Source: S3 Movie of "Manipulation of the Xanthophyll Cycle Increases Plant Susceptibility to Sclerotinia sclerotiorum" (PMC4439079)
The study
The authors inoculate Arabidopsis leaves with Sclerotinia, a necrotrophic fungus, and use chlorophyll fluorescence imaging, mutants, inhibitors and pigment and hormone measurements to study how leaf photoprotection and defence relate to infection.

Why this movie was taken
It follows non-photochemical quenching (NPQ), a measure of absorbed light energy lost as heat, at low light (133 µmol photons m-2 s-1), close to growth conditions; a companion movie uses high light. One inoculated leaf is shown, dark-adapted for 1 h after inoculation, then lit; the light is switched off at 4 min. Agar plugs carrying mycelium were used to inoculate; the inoculated spot is not labelled. Images come from an Imaging-PAM fluorometer. Colour is false colour for NPQ, from zero (black) to one (purple); elsewhere the paper plots NPQ/4 on this scale. The printed clock runs from 20' to 5.50', probably 20 s to 5 min 50 s, but the notation is ambiguous. No scale bar is seen.

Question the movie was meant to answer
How does NPQ change over time, in the light and then in the dark, in inoculated and un-inoculated parts of a leaf at low light?

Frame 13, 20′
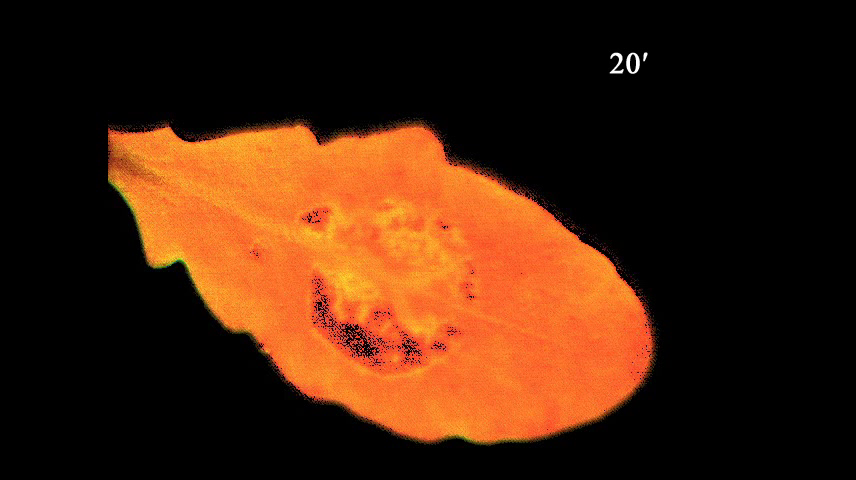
The chloroplasts of this Arabidopsis leaf are balancing light capture against damage while Sclerotinia, which kills host tissue to feed on it, occupies part of the blade. In light, photosynthetic electron transport pumps protons into the thylakoid lumen. The acidity activates PsbS within seconds and, over minutes, the de-epoxidase that converts violaxanthin to zeaxanthin; together they make the photosystem II antennae shed energy as heat, read here as NPQ. In healthy leaves, a dark-adapted Calvin cycle uses ATP slowly at first, so even modest light can raise NPQ transiently.

The dark reading at 0′ is zero across the leaf, as expected for the reference state. By 20 s of light most of the blade has built low, fairly even NPQ, so induction has begun. A roughly circular mid-blade patch, probably the inoculation site, behaves differently. Much of its interior is patchy and slightly more quenched than the surrounding tissue, while a crescent along one margin is close to zero. Cells in that crescent may be failing to build or use the proton gradient, or may be too damaged to give reliable fluorescence; an overlying plug could also distort the signal. One reading cannot separate these.

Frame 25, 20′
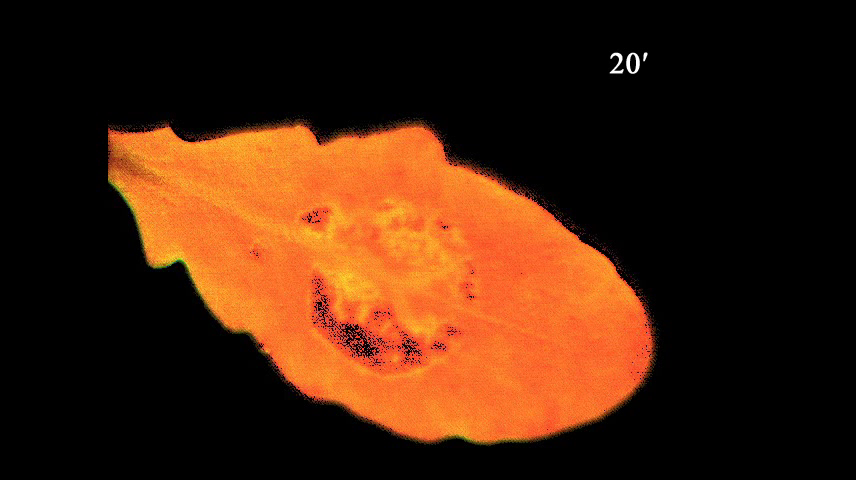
The leaf shows no new physiological response here. The clock still reads 20′ and the NPQ pattern is the same across the blade, so this is almost certainly one measurement held on screen. NPQ is calculated from brief saturating flashes that reveal maximal fluorescence, so the leaf's state between flashes is not sampled. The unchanged pattern therefore does not mean that quenching has reached a steady state, or that the near-zero crescent has stopped responding.

The held image does show that the disturbance is uneven within the patch. Tissue with near-zero readings lies directly beside more strongly quenched tissue, and a small separate low spot sits outside the patch toward the petiole. Neighbouring cells probably differ in damage or in how well they sustain the proton gradient, though very weak fluorescence could also give unreliable zeros. The next clock step will be the first test of whether these regions follow different kinetics.

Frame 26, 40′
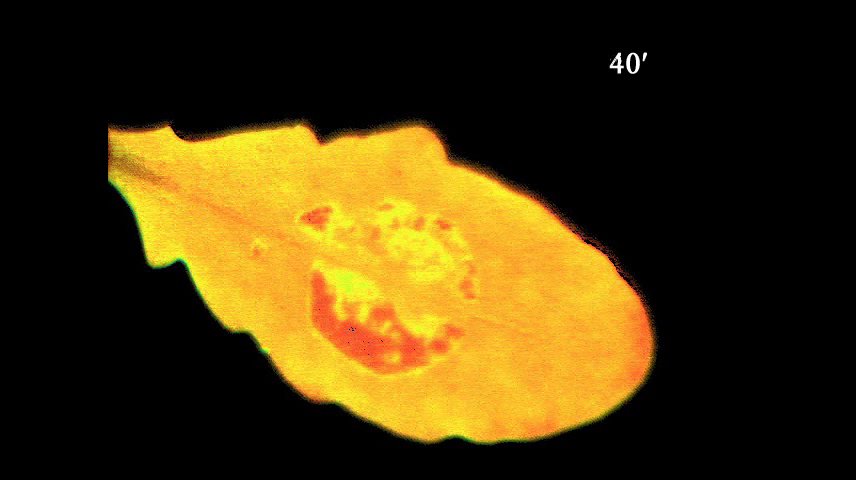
Chloroplasts across the leaf are building up heat dissipation: NPQ has risen throughout the blade in one clock step. If that step is 20 s, the speed fits mainly PsbS responding to a more acidic lumen; large-scale zeaxanthin formation usually takes longer. Protons are probably accumulating faster than ATP synthase releases them, because the Calvin cycle is still activating.

The crescent has also climbed, from near zero to roughly the level the healthy blade showed at 20′. Most of its tissue is therefore not photosynthetically dead, and the earlier worry about unreliable zeros now looks less likely there. It still lags, perhaps because damaged cells have slower electron transport or leakier thylakoids. Patches inside the lesion, already ahead, have now pulled further above the surrounding blade, possibly because stressed cells consume less ATP and NADPH. Infection thus seems to push neighbouring tissue in opposite directions, although NPQ alone cannot identify the cause.

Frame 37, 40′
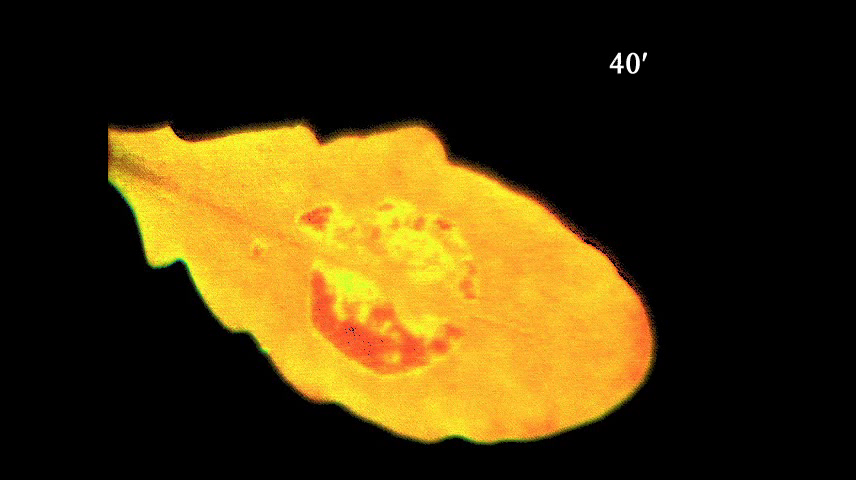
The leaf shows no new response: the clock still reads 40′ and NPQ is unchanged in the blade and lesion, so this is almost certainly the same measurement held on screen. It says nothing about whether the proton gradient is still growing.

The held pattern does refine the lesion's layout. The triangular low patch and the small spot toward the petiole are each partly bordered by tissue with higher NPQ than the healthy blade, and the crescent has its strongest neighbour on its inner side. One possibility is that badly affected cells quench poorly while less damaged cells beside them over-quench, because their carbon fixation is slowed but their thylakoids still hold protons. The crescent's outer side meets near-normal tissue with little such border, however, so this is not a simple gradient of damage spreading outward. Plug contact or uneven fungal entry could also shape it.

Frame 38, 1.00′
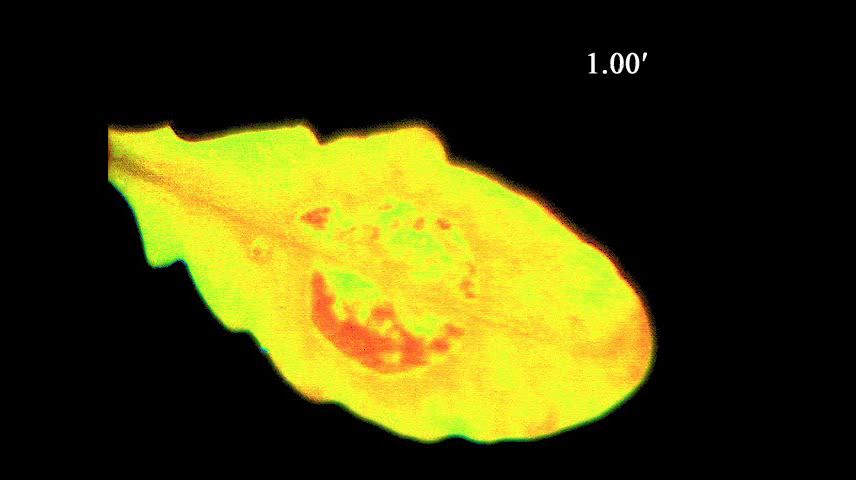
Chloroplasts across the uninfected blade are still strengthening heat dissipation, with NPQ rising clearly again. The printed step from 40′ to 1.00′ fits 20 s intervals, so the leaf is one minute into light. At this age the rise is probably still mostly PsbS acting on a growing proton gradient, with zeaxanthin perhaps starting to contribute.

The crescent rises too, but roughly half as fast as the blade, and almost none of its points still read zero. Its gap from healthy tissue has therefore widened, as expected if its cells are slow to build a proton gradient, through weak electron transport or somewhat leaky thylakoids. The patches inside the lesion keep rising and stay above their immediate neighbours, but parts of the healthy margin now nearly match them, so their lead may be partly faster induction.

Healthy tissue is also becoming uneven: the midrib, the tip and much of the tissue around the lesion lag behind the margins. Local differences in carbon fixation or light absorption could explain this without fungal spread.

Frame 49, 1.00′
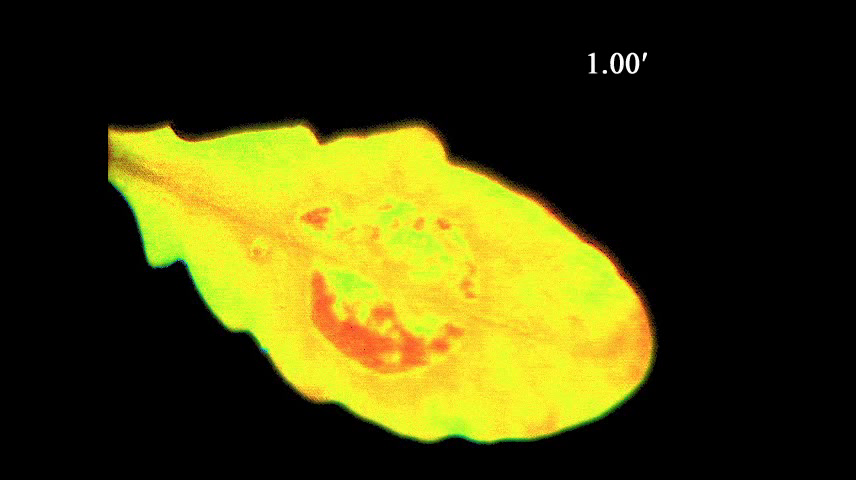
The leaf shows no new response: the clock still reads 1.00′ and NPQ is unchanged in blade and lesion, so this is almost certainly the same measurement held on screen. It cannot tell us how far the slow-rising crescent will go.

The held pattern does show that poor quenching follows much of the lesion's rim. The triangular patch and several small low islands lie along the margin opposite the crescent, and together they trace a broken ring around the more strongly quenched interior patches. Cells at the rim are probably the most impaired, either because hyphae leaving the plug attack there first or because the plug's edge pressed or wetted the tissue. The interior is not uniformly over-quenched, however: along the midrib it stays close to the level of the surrounding blade, so infection's effect on heat dissipation is patchy even within the ring.

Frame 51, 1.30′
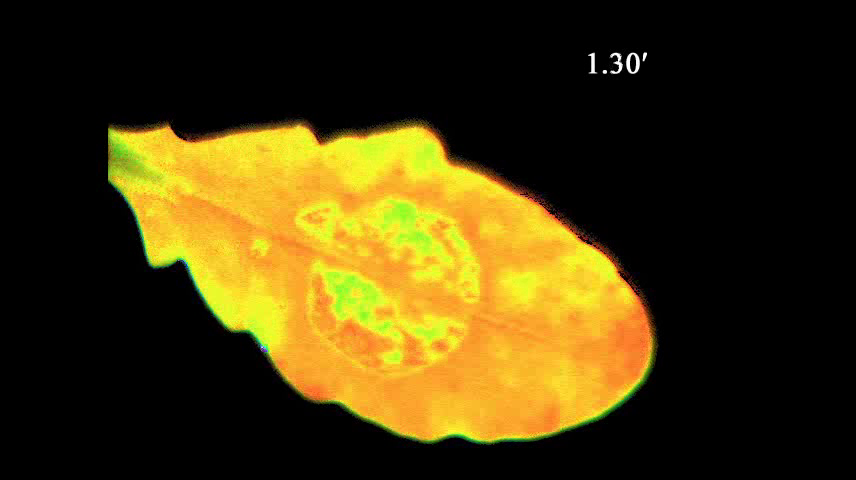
Healthy chloroplasts have passed their NPQ peak and are now relaxing, with quenching falling across most of the blade while the light stays on. The Calvin cycle is probably now using ATP fast enough for ATP synthase to release lumen protons, so PsbS-dependent quenching subsides. The fall is uneven: the tip drops lowest while some marginal patches stay high or have not yet turned down, perhaps because carbon fixation or stomatal opening varies locally.

The lesion does not follow. Its most quenched patches keep rising as the blade falls, so they stand out more sharply, which weakens the idea that they led merely through faster induction. Their cells probably remain short of ATP-consuming carbon fixation, although retained zeaxanthin could also sustain quenching. The crescent makes one of its largest gains and nearly meets the falling blade, so it is slow to induce rather than unable to quench. The small spot toward the petiole also stays above its surroundings. The basal midrib rises strongly, so opposing the blade's decline is not unique to infected tissue.

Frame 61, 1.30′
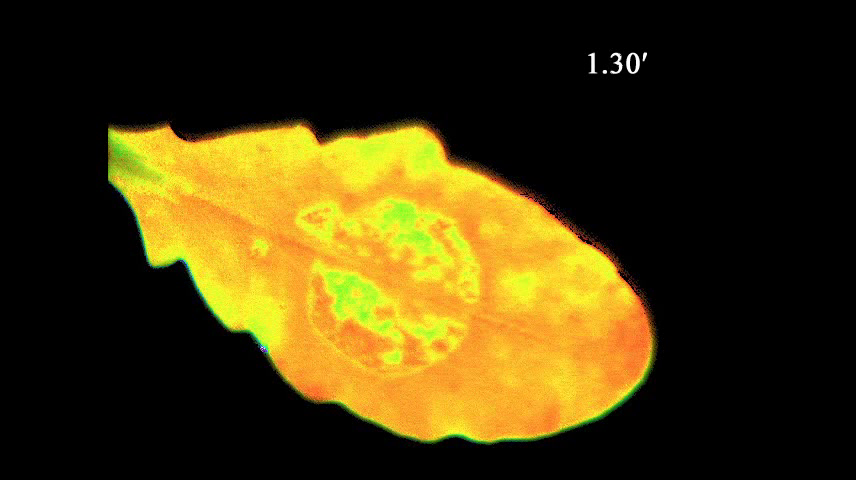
The leaf shows no new response: the clock still reads 1.30′ and the NPQ pattern is the same in blade and lesion, so this is almost certainly the same measurement held on screen. It cannot show whether healthy chloroplasts are still relaxing their quenching.

The held pattern does refine the lesion. A narrow, smooth arc of slightly raised NPQ bounds the crescent on its outer side, with near-normal blade just beyond. So sharp an edge probably marks the plug's footprint, where hyphae or plug contact altered the cells; strong effects on quenching seem largely confined to it. The triangular patch now has a well-quenched border around a core near blade level, so my earlier picture of a poorly quenching rim holds mainly for early induction. These rim cells can build quenching, but late, perhaps because their electron transport starts slowly. The next measurement will show whether they also relax late.

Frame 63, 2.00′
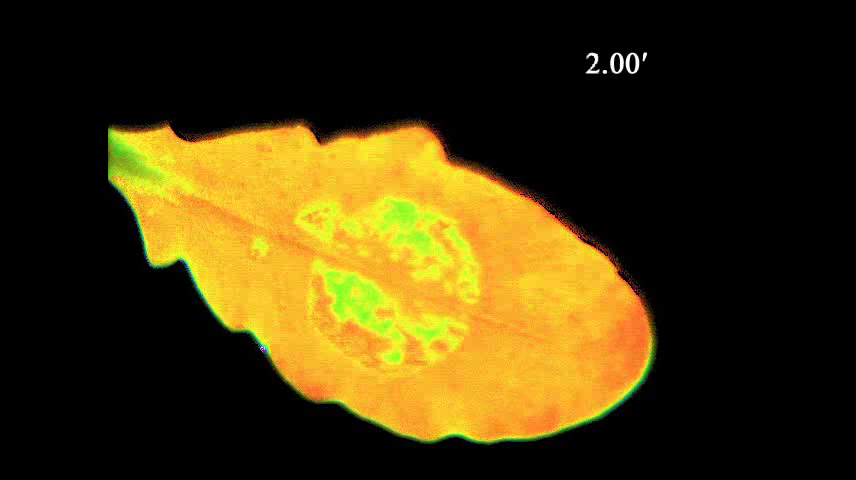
Healthy chloroplasts finish much of their relaxation here: the margin and mid-blade patches that still had raised NPQ at 1.30′ fall to the level of the tissue around them, which itself changes little. Those patches were mostly late rather than set at a different level, probably because carbon fixation switched on at slightly different times across the leaf and ATP synthase then drained the lumen. The tip stays lowest and the basal midrib climbs further, so some regional differences are more lasting.

The lesion's strongly quenched patches do not join this fall. The triangular patch's border and the rim strip facing the tip rise a little and the small spot toward the petiole stays raised, so late induction is not yet followed by relaxation there. A lasting proton gradient where carbon fixation is weak is one explanation; zeaxanthin could contribute. The crescent edges closer to blade level and its thin outer arc persists, so most of the contrast now lies between over-quenched lesion tissue and a nearly uniform blade.

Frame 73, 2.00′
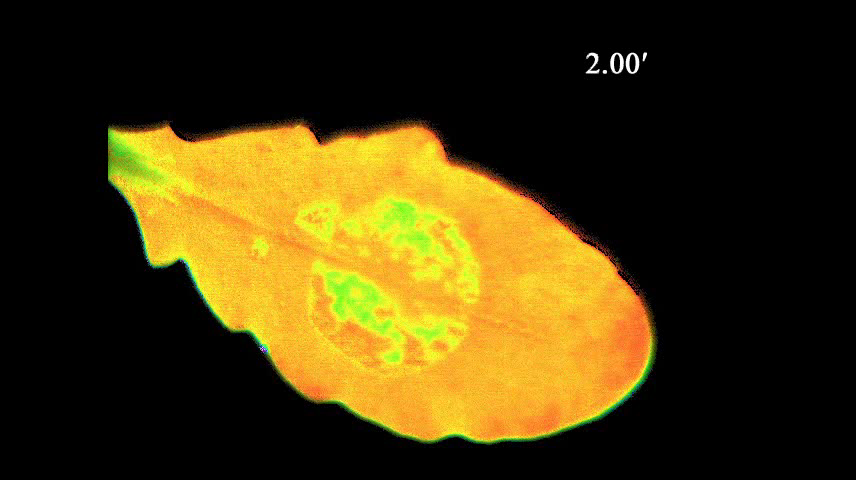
The leaf shows no new response: the clock still reads 2.00′ and the NPQ levels and boundaries are the same in blade and lesion, so this is almost certainly the same measurement held on screen, with only compression grain differing. It cannot show whether the lesion's quenching has stabilised.

The held pattern shows over-quenched tissue on both sides of the midrib, while a band along the vein inside the lesion stays near blade level. Chloroplasts there seem to keep a more normal balance between proton pumping and ATP use. Perhaps hyphae or the plug made poorer contact along the vein, or the thicker vein tissue is less affected; NPQ cannot distinguish these. Cells along the crescent's thin outer arc, at the probable plug edge, have not fully rejoined the relaxed blade either.

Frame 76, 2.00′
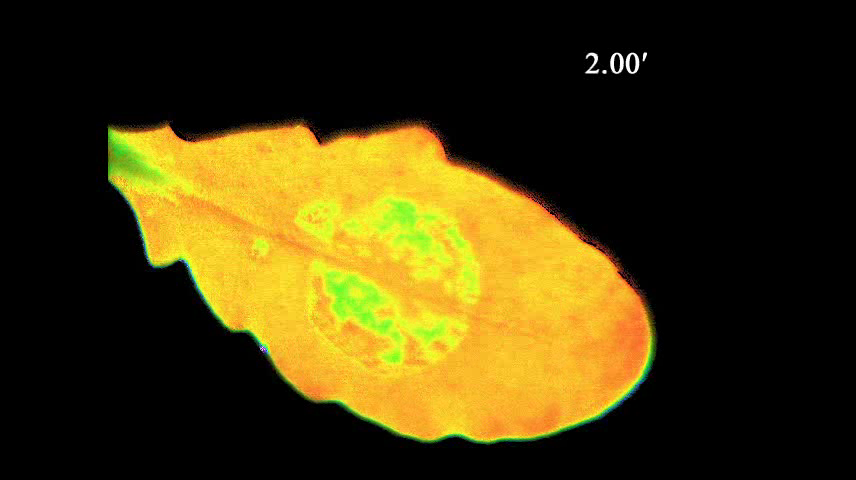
Healthy chloroplasts have stopped relaxing their quenching: although the clock still reads 2.00′, NPQ across the blade is now very slightly higher, with the tip still lowest. Every region steps to a new level at once, so this is most likely a second measurement shown under an unchanged label; its exact time is unknown. The fast loss of quenching has therefore bottomed out, probably because ATP use and proton pumping are coming into balance.

Slow-starting lesion cells gain much more. The rim strip facing the tip rises most, the core of the triangular patch and the small spot toward the petiole rise too, and the crescent reaches the level of the blade just outside it. These cells are still building quenching after the healthy blade has relaxed, probably because their lumen stays acidic while carbon fixation uses little ATP. The strongest lesion patches edge upward and neither spread nor relax, so there is no sign of infection advancing.

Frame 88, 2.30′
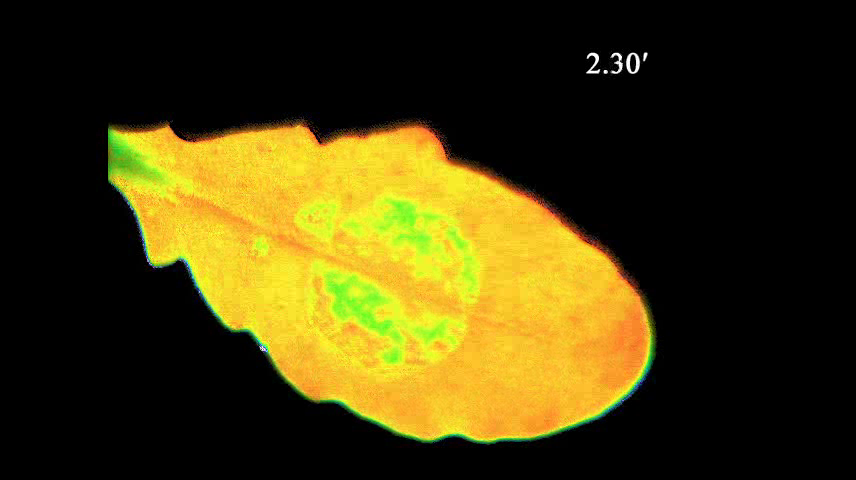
Healthy chloroplasts continue a slight upward turn in quenching: NPQ edges up across parts of the blade, and the lowest areas, at the tip and along the adjoining margin, recover part of their deficit. ATP use and proton pumping are probably settling toward balance, with a small overshoot correcting itself or a little zeaxanthin accumulating; the rise is too small to choose between these.

Slow-starting lesion cells also gain again. The core of the triangular patch rises with its border, the crescent now reads a little above the blade just outside it, and the rim strip facing the tip strengthens. This repeats the direction of the previous reading, so their late build-up is sustained. The strongest patches stay high without clear spread, and the midrib band stays near blade level. The lesion is thus becoming more uniformly over-quenched within a fixed footprint, which fits impaired ATP use better than advancing hyphae.

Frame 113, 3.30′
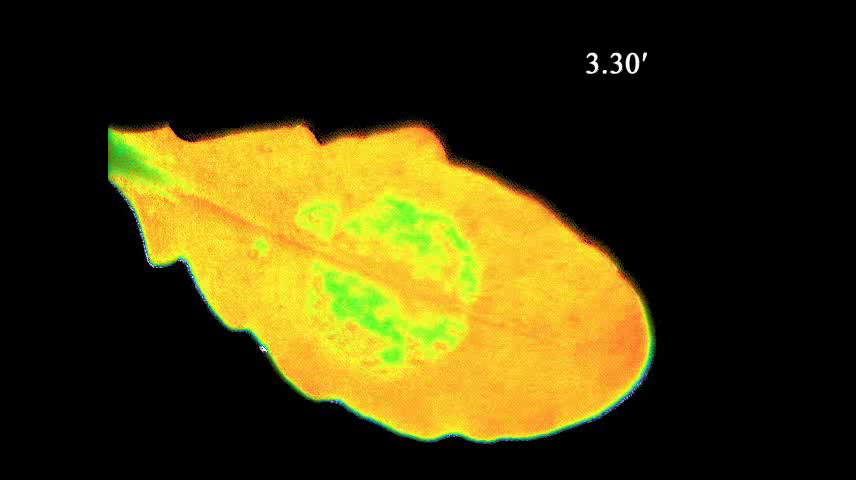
Healthy chloroplasts have settled near a low-light steady state. NPQ across the blade barely changes through 3.00′ and 3.30′, apart from a slight recovery at the still-lowest tip, so proton pumping and ATP use are probably close to balance. The basal midrib is an exception and stays far above the rest of the leaf.

Crescent cells keep building quenching at both readings: their remaining low areas shrink, and most of the tissue now clearly exceeds the blade just outside it. A permanently leaky thylakoid membrane is therefore unlikely for most of these cells. They started slowly but can hold a gradient, and weak carbon fixation may now keep it high. This minutes-long rise would also suit gradual zeaxanthin formation, which NPQ cannot separate from PsbS.

The strongest patches hold, and the rim strip facing the tip becomes more continuous without moving outward. The triangular patch still keeps a small lower core, and tissue along the midrib stays near blade level. Over-quenching thus fills in the footprint rather than spreading beyond it.

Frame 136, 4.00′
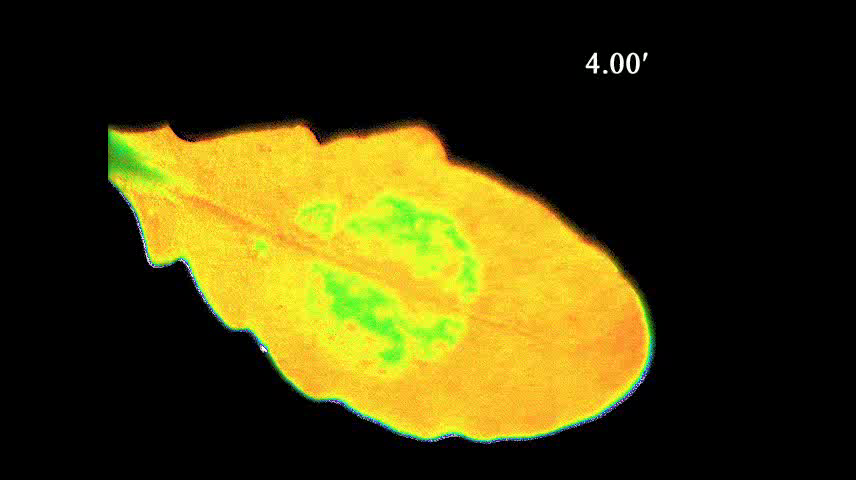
Cells in the slowest parts of the lesion are still adding heat dissipation. The crescent gains again and keeps only scattered low points, mainly at its outer edge. The triangular patch's core rises in step with its border, and a low point beside the small spot toward the petiole becomes less distinct. These cells now sustain a proton gradient, probably held up by weak ATP use, with gradual zeaxanthin formation a possible addition. Their rise has not clearly levelled off.

The strongest patches hold without spreading, so they seem near their own steady state, and tissue along the midrib still stays near blade level. Healthy tissue creeps up very slightly, including at the tip, which remains lowest. A little zeaxanthin or a state transition, which moves antennae away from photosystem II, could do this.

This is probably the last reading made in the light. In darkness, quenching that depends on the proton gradient should collapse within a minute or two, whereas zeaxanthin-dependent quenching or photodamage would linger.

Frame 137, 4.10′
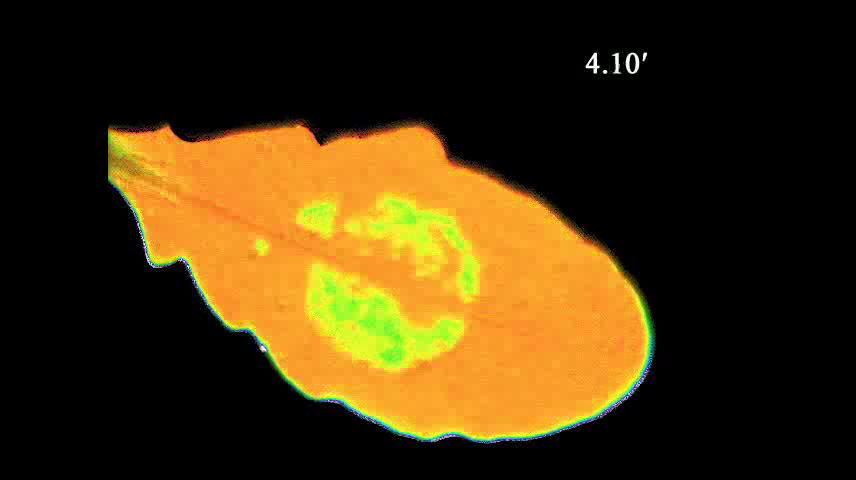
Healthy chloroplasts start losing heat dissipation as darkness begins: within about 10 s of the switch-off, the blade loses roughly 30% of its NPQ on the display scale. The tip, already near that lower level, hardly changes, so its deficit nearly vanishes. Without electron transport, protons drain from the lumen and PsbS-dependent quenching collapses. The strongly quenched basal midrib falls by more than half, so its high level mostly needed the proton gradient.

Lesion cells split into two groups. Patches that led early and were most quenched in light drop by at least as much as the blade, although they stay above it; tissue flanking the midrib inside the lesion drops too. Much of their excess therefore depended on a proton gradient, as weak ATP use would predict. The slow starters do not fall: the core of the triangular patch and the rim strip facing the tip hold, and the crescent even rises a little throughout this reading.

Weak ATP use in light cannot alone explain that persistence. Retained zeaxanthin, a lumen that stays acidic or photodamage could contribute. The crescent's rise in darkness is unexplained; continued de-epoxidation in a still acidic lumen is one guess.

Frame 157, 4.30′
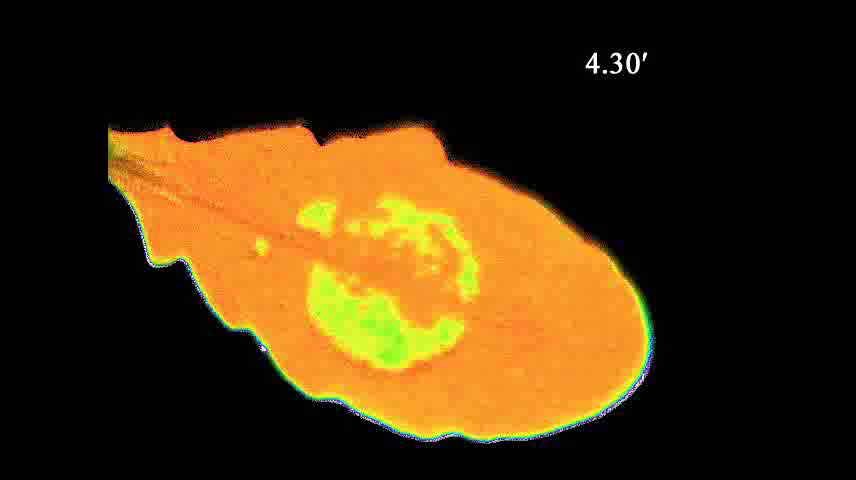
Healthy chloroplasts keep shedding heat dissipation, but more slowly: NPQ falls only slightly across the blade between about 10 and 30 s of darkness, mostly toward the petiole. The basal midrib continues down, as expected if its high level relied on a proton gradient that is now draining. Some quenching remains, so relaxation is not complete.

Early-leading lesion cells keep relaxing and lose more than the blade does in this step. The formerly strongest patches weaken on both sides of the midrib, the islands on the triangular patch's side thin out, and the small spot toward the petiole dims. This part of the lesion's quenching still depended on a proton gradient, probably one that drains late or that retained zeaxanthin helps PsbS respond to. Irreversible photodamage cannot explain the declining part.

The crescent holds its raised level while much of its inner neighbour falls to or below it, so the order seen in light has reversed there: cells that were slowest to build quenching are now slowest to lose it. Photodamage or retained zeaxanthin could underlie this more persistent part.

